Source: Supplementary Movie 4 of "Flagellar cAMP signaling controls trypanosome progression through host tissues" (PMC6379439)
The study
The authors infect tsetse flies (Glossina morsitans morsitans) with the parasite Trypanosoma brucei and ask what PDEB1, a flagellar phosphodiesterase that breaks down cAMP, does during the parasite's passage through fly tissues. They compare wild-type parasites with a PDEB1 knockout, alone or mixed.

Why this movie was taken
It belongs to the co-infection experiments. The fly was fed a 2:1 mixture of PDEB1 knockout parasites carrying cytoplasmic dsRed and untagged wild-type parasites. The dissected proventriculus, the organ at the junction of foregut and midgut, was imaged at day 14 post infection. One panel merges DIC (grey, showing fly tissue and any unlabelled cells) with red fluorescence (dsRed, marking knockout parasites only); wild-type parasites carry no fluorescent label and could be seen only in DIC. There are 200 frames; the frame interval is not stated. Spinning disc microscope. Scale bar 100 µm.

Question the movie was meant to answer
In a fly given both genotypes, which parasites are present in the proventriculus, in what numbers and where, and what does each do over time?

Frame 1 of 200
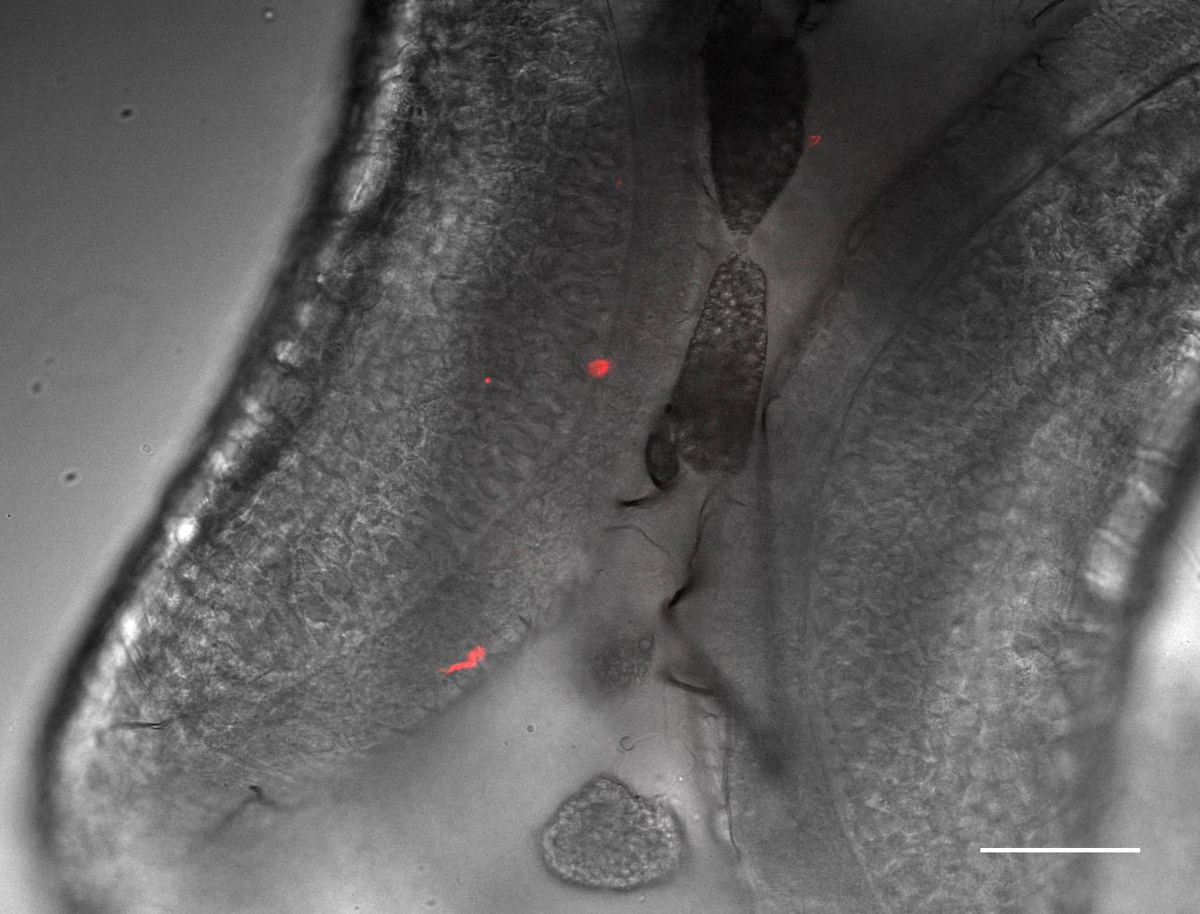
The tsetse proventriculus is a valve between foregut and midgut, and its secretory epithelium makes the peritrophic matrix, the sleeve that encloses the bloodmeal. From other work, trypanosomes that establish in the midgut cross into the ectoperitrophic space between this sleeve and the epithelium, then swim forward to the proventriculus, where they develop further on their way to the salivary glands. PDEB1 degrades cAMP in the flagellum; without it cAMP should rise, which could disturb how parasites sense and respond to their surroundings (in culture, deleting PDEB1 abolishes pH taxis, PMC8807625). The co-infection tests whether knockout cells reach this organ when wild-type cells share the same fly.

At day 14, this optical plane holds very few dsRed-positive knockouts, although they made up two thirds of the inoculum. One slender, kinked cell, a little over 30 µm from end to end and so consistent with a single trypanosome, overlies the inner margin of the thick tissue wall. A compact rounded signal, a dot and a faint profile beside dark material in the central space could be other parasites, end-on cells or remnants. The view cannot place any of them relative to the peritrophic matrix. Unlabelled wild-type cells cannot be told from the textured tissue in a still image, so their numbers remain open; movement may reveal them.

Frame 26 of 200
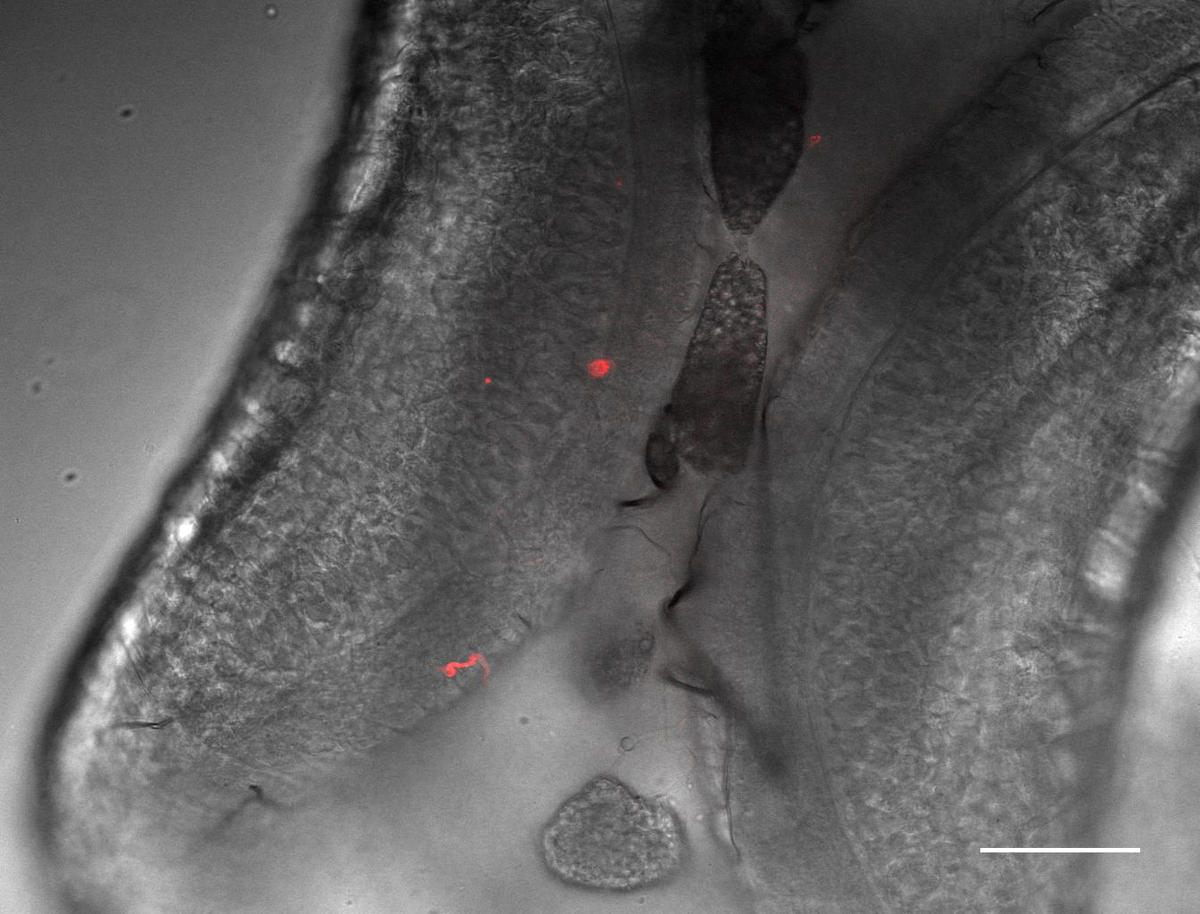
Unlabelled cells are packed and moving through the spaces between the folded layers on one side of the proventriculus. The DIC texture there loses more than half of its pattern within five frames, inside a forked band whose lumen-side arm is 50–60 µm wide, while the tissue between the arms and the opposite wall stay still. Compression, vibration or gut contraction would not respect those borders, so a dense swarm of wild-type trypanosomes is the best explanation. In other infected flies, swarms fill tissue spaces so densely that their beating hides the tissue (PMC5570225). No clear dsRed-positive cell lies within the moving band, so knockouts are not a visible part of it. Whether this is ectoperitrophic space remains a guess without a stained matrix.

The knockout trypanosome lies at the lumen-facing edge of the swarm, where movement is weaker. It is alive, but makes almost no headway: its body goes from kinked to an arch of about 45 µm that reaches past the margin, then draws back into a sinuous shape with one thin end hooked over. Flagellar beating best explains this, so PDEB1 loss has not abolished motility here; attachment, confinement or ineffective swimming could each hold the cell in place. Its length would suit a long proventricular form, although two overlapping cells remain possible. The rounded signal and the dot keep their shape and position, which favours immobile cells or remnants.

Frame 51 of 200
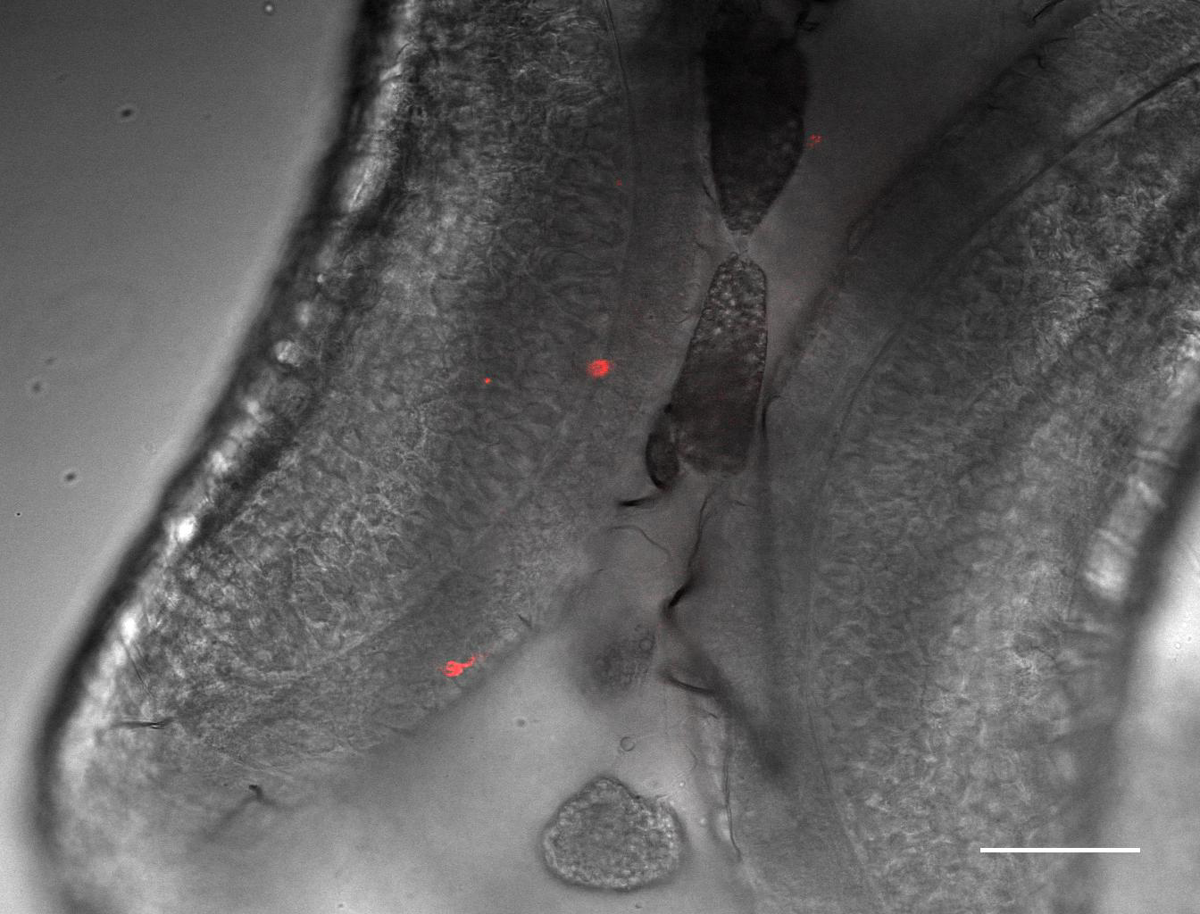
The knockout trypanosome keeps bending without travelling, beside a swarm that keeps moving. It folds into a compact, several-pronged bundle early in the interval, holds roughly that form, then begins to extend its thinner end toward the inner tissue margin again. The bulkier end stays almost in place while the other does most of the reaching, which favours a cell held or wedged at that end over one swimming freely and turning back. The thin end is probably the anterior with its flagellar tip, though its identity cannot be confirmed here. Folding of one long body would explain the prongs, but two entangled cells or a dividing cell remain possible.

The unlabelled swarm fills the same forked band, with unchanged borders, so the wild-type population is probably held by the tissue layers and is not spreading during the recording. Late in the interval a slender body without dsRed appears for a few frames in the central space just beyond the inner margin and then fades, probably a wild-type cell swimming through focus. No further dsRed-positive cell swims into view, and the rounded signal and dot stay put, so motile knockouts remain very scarce in this plane.

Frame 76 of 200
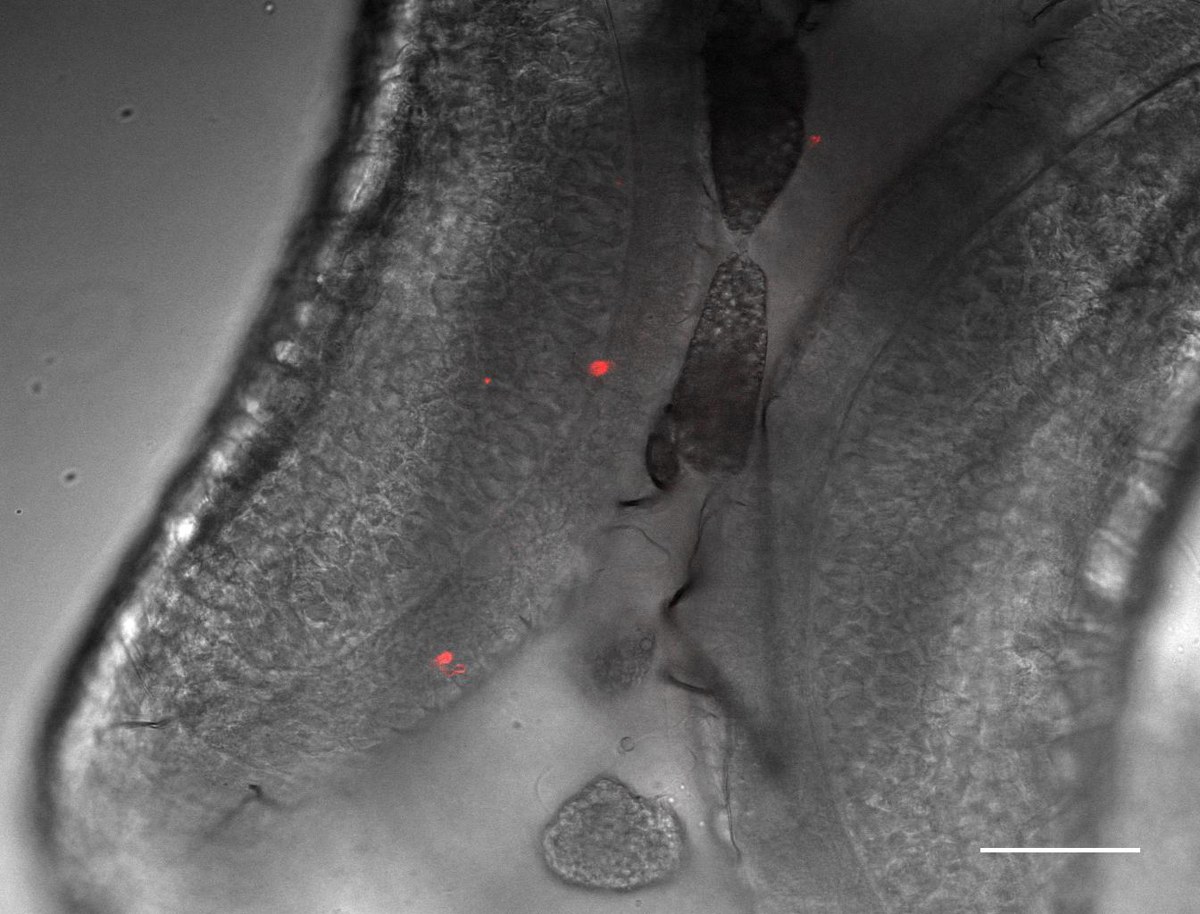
Single unlabelled trypanosomes now become visible outside the swarm. In the central space a slender body without dsRed comes into focus beyond the inner margin and moves about 65 µm away from it over some 18 frames, taking a new curve in almost every frame; a second thrashes at the outer edge of the opposite wall. Both look and move like trypanosomes and are most likely wild type. The dense unlabelled swarm continues unchanged.

The knockout trypanosome meanwhile refolds in one small area. Its thin end stays stretched along the inner tissue margin at first, then draws back into a compact bundle. The body opens into a hooked shape, and finally gathers into a bright, dense part joined by a faint thread to a thin loop. The dense part is probably cell body folded or tilted along the optical axis, and the loop the thinner end curling back. Two entangled cells remain possible, and fast beating during exposure could double the outline.

The bulky end has shifted about 7 µm away from the margin, which weakens my earlier suggestion that it was firmly held; a loose tether or confinement fits better. The unlabelled cell in the central space travels and the knockout does not, but one is in fluid and the other against tissue, so this cannot be credited to PDEB1 loss. No additional motile knockout appears, and the rounded signal and dot stay put.

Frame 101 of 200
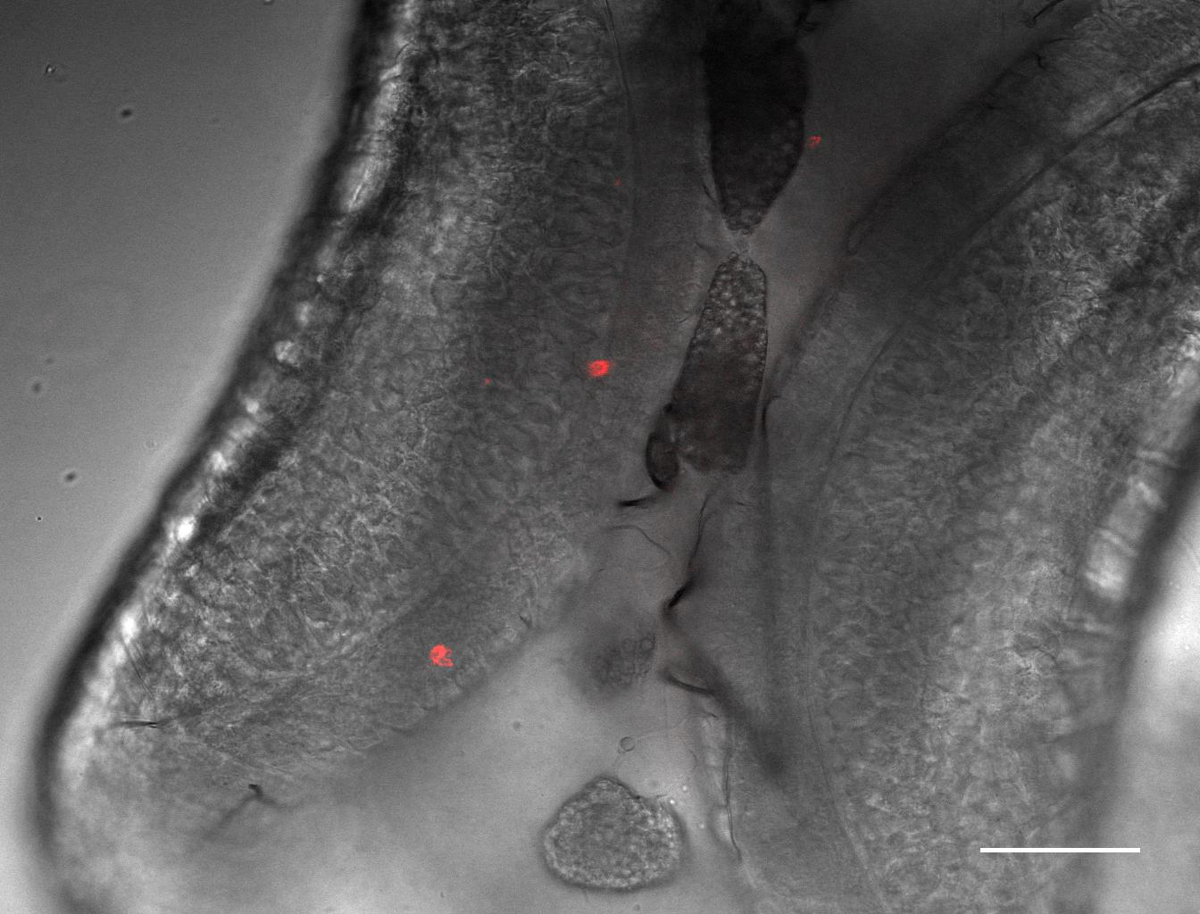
The knockout trypanosome goes through another reach-and-fold cycle without travelling. Its thin end straightens into a wavy thread about 25–30 µm long, directed again toward the inner tissue margin. It then shortens, and the whole cell ends as a coiled bundle roughly 12 µm across. Because the thread carries cytoplasmic dsRed, it must contain cell body and not just a bare flagellum, which fits the tapered front of a long proventricular form. The beat probably first straightens this flexible front, then curls it back against the bulkier rear. The dense part moves only a few micrometres farther from the margin, so a loose tether, confinement or inefficient swimming all remain possible.

Unlabelled trypanosomes are active around it. The swarm persists; the body followed earlier in the central space slows and leaves focus; two more slender bodies appear there, one heading away from the inner margin at about 6 µm per frame; and another enters the fluid outside the organ. All are probably wild type, some perhaps spilled at dissection.

The immobile rounded signal is about as large as the coil, so it could be a curled knockout that has stopped moving, though a remnant fits equally well. The dot dims while the rounded signal keeps its brightness, so general bleaching is unlikely; loss of dye or a shift out of focus fits better. No new motile knockout arrives.

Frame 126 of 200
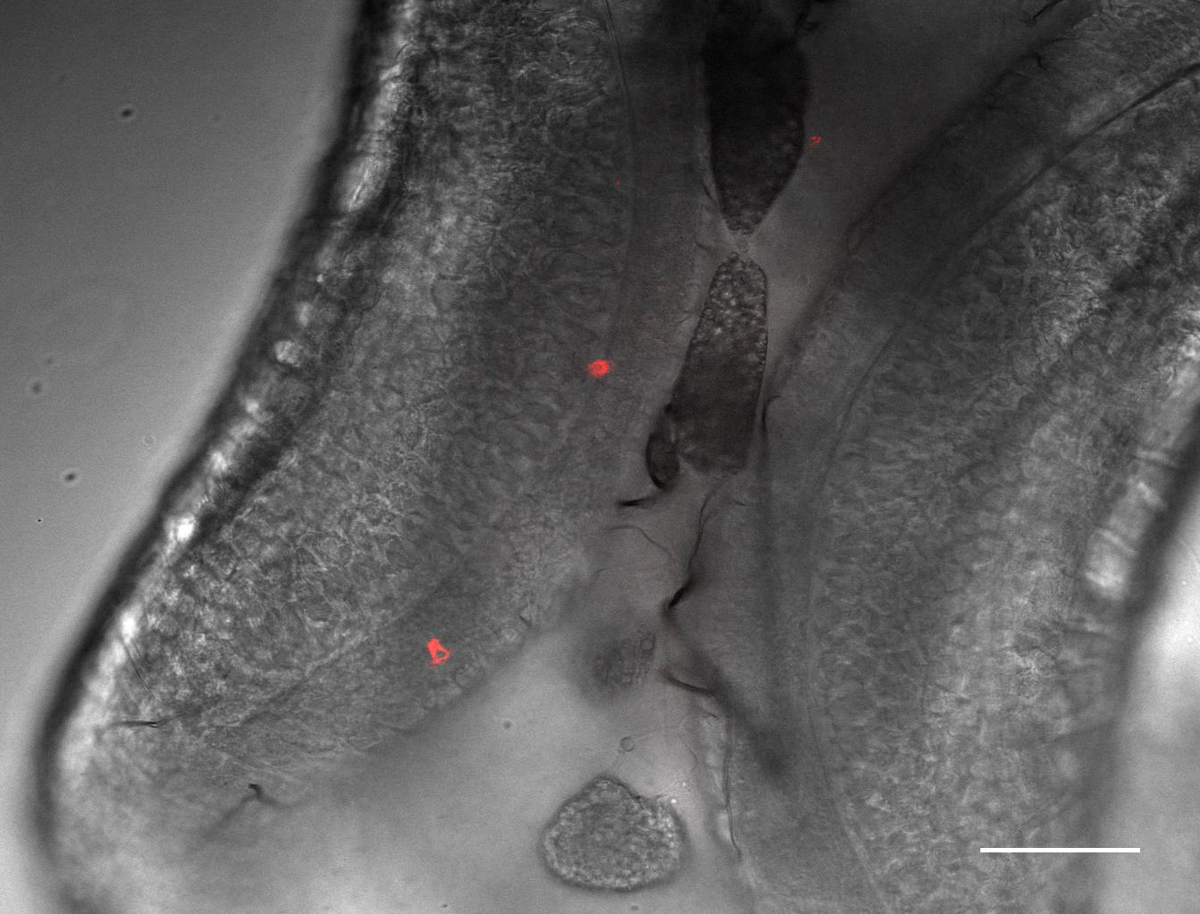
The knockout trypanosome repeats its reach-and-fold cycle in place: from a coil it sends its thin front about 30 µm toward the inner margin, then curls back into an open loop about 12 µm across. A continuous slender body around a clear centre favours one long cell folded on itself over two entangled cells.

In the fluid outside the organ, a slender body without dsRed, about 40 µm long, travels some 100 µm at roughly 6 µm per frame and leaves view, bending anew in each frame while neighbouring particles stay put. Drift would move those too, so this is most likely a swimming wild-type trypanosome, perhaps spilled at dissection. Its length is close to the stretched knockout's. Its speed also suggests, as a guess, that frames are a fraction of a second apart. The knockout's outline overlaps itself closely from one frame to the next, so its reaching and folding is probably much slower than a flagellar beat. Comparing their travel would still be unfair, because one is in open fluid and the other against tissue.

Two other unlabelled bodies in the central space move out of focus or out of view early on, and the swarm stays as dense and as confined as before. The rounded signal stays immobile and nearly as bright, while the small dot has gone, so focus or dye loss is likelier than bleaching. No new knockout appears.

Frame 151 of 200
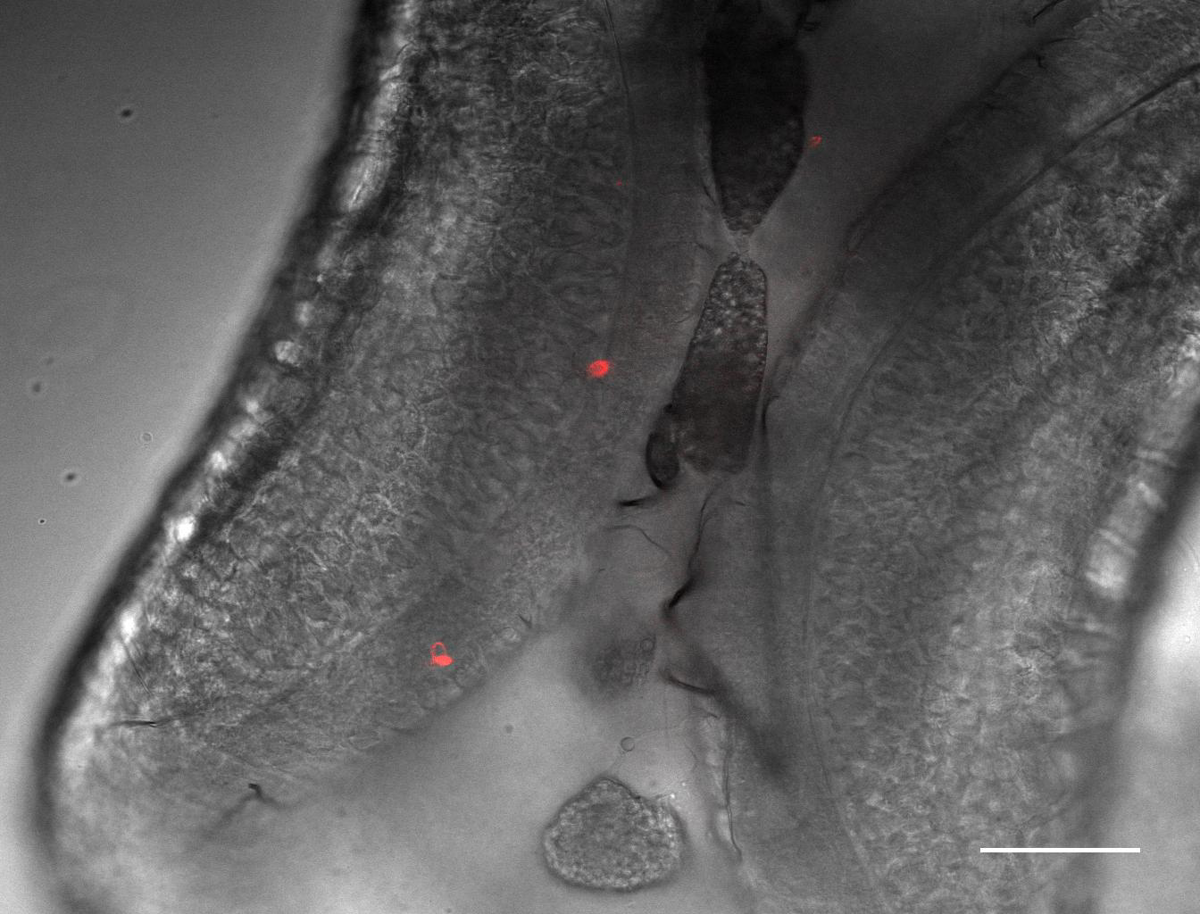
The knockout trypanosome runs one more reach-and-fold cycle without leaving its spot. It stays a closed loop at first, then within about six frames throws a thin front out to the inner tissue margin, spanning about 35 µm, while the thicker remainder stays hooked. It then draws the front back and ends as a thin loop on a dense base, about 15 µm across.

The loop lies where the hook was, and the dense base where the extended front emerged, so the base is probably the front crumpled back on itself. The dense part therefore marks wherever the body overlaps or tilts, and my earlier reading of it as a constant bulky rear was too firm. The flagellum still generates strong bending, so the lack of progress is better explained by confinement, a loose tether or poorly coordinated beating than by loss of motor force.

The unlabelled swarm keeps moving in the same forked band, again with unchanged borders and undiminished activity, so the packed wild-type cells are probably still healthy. No single unlabelled swimmer stands out in the open fluid this time. The rounded signal remains inert and no other motile knockout appears.

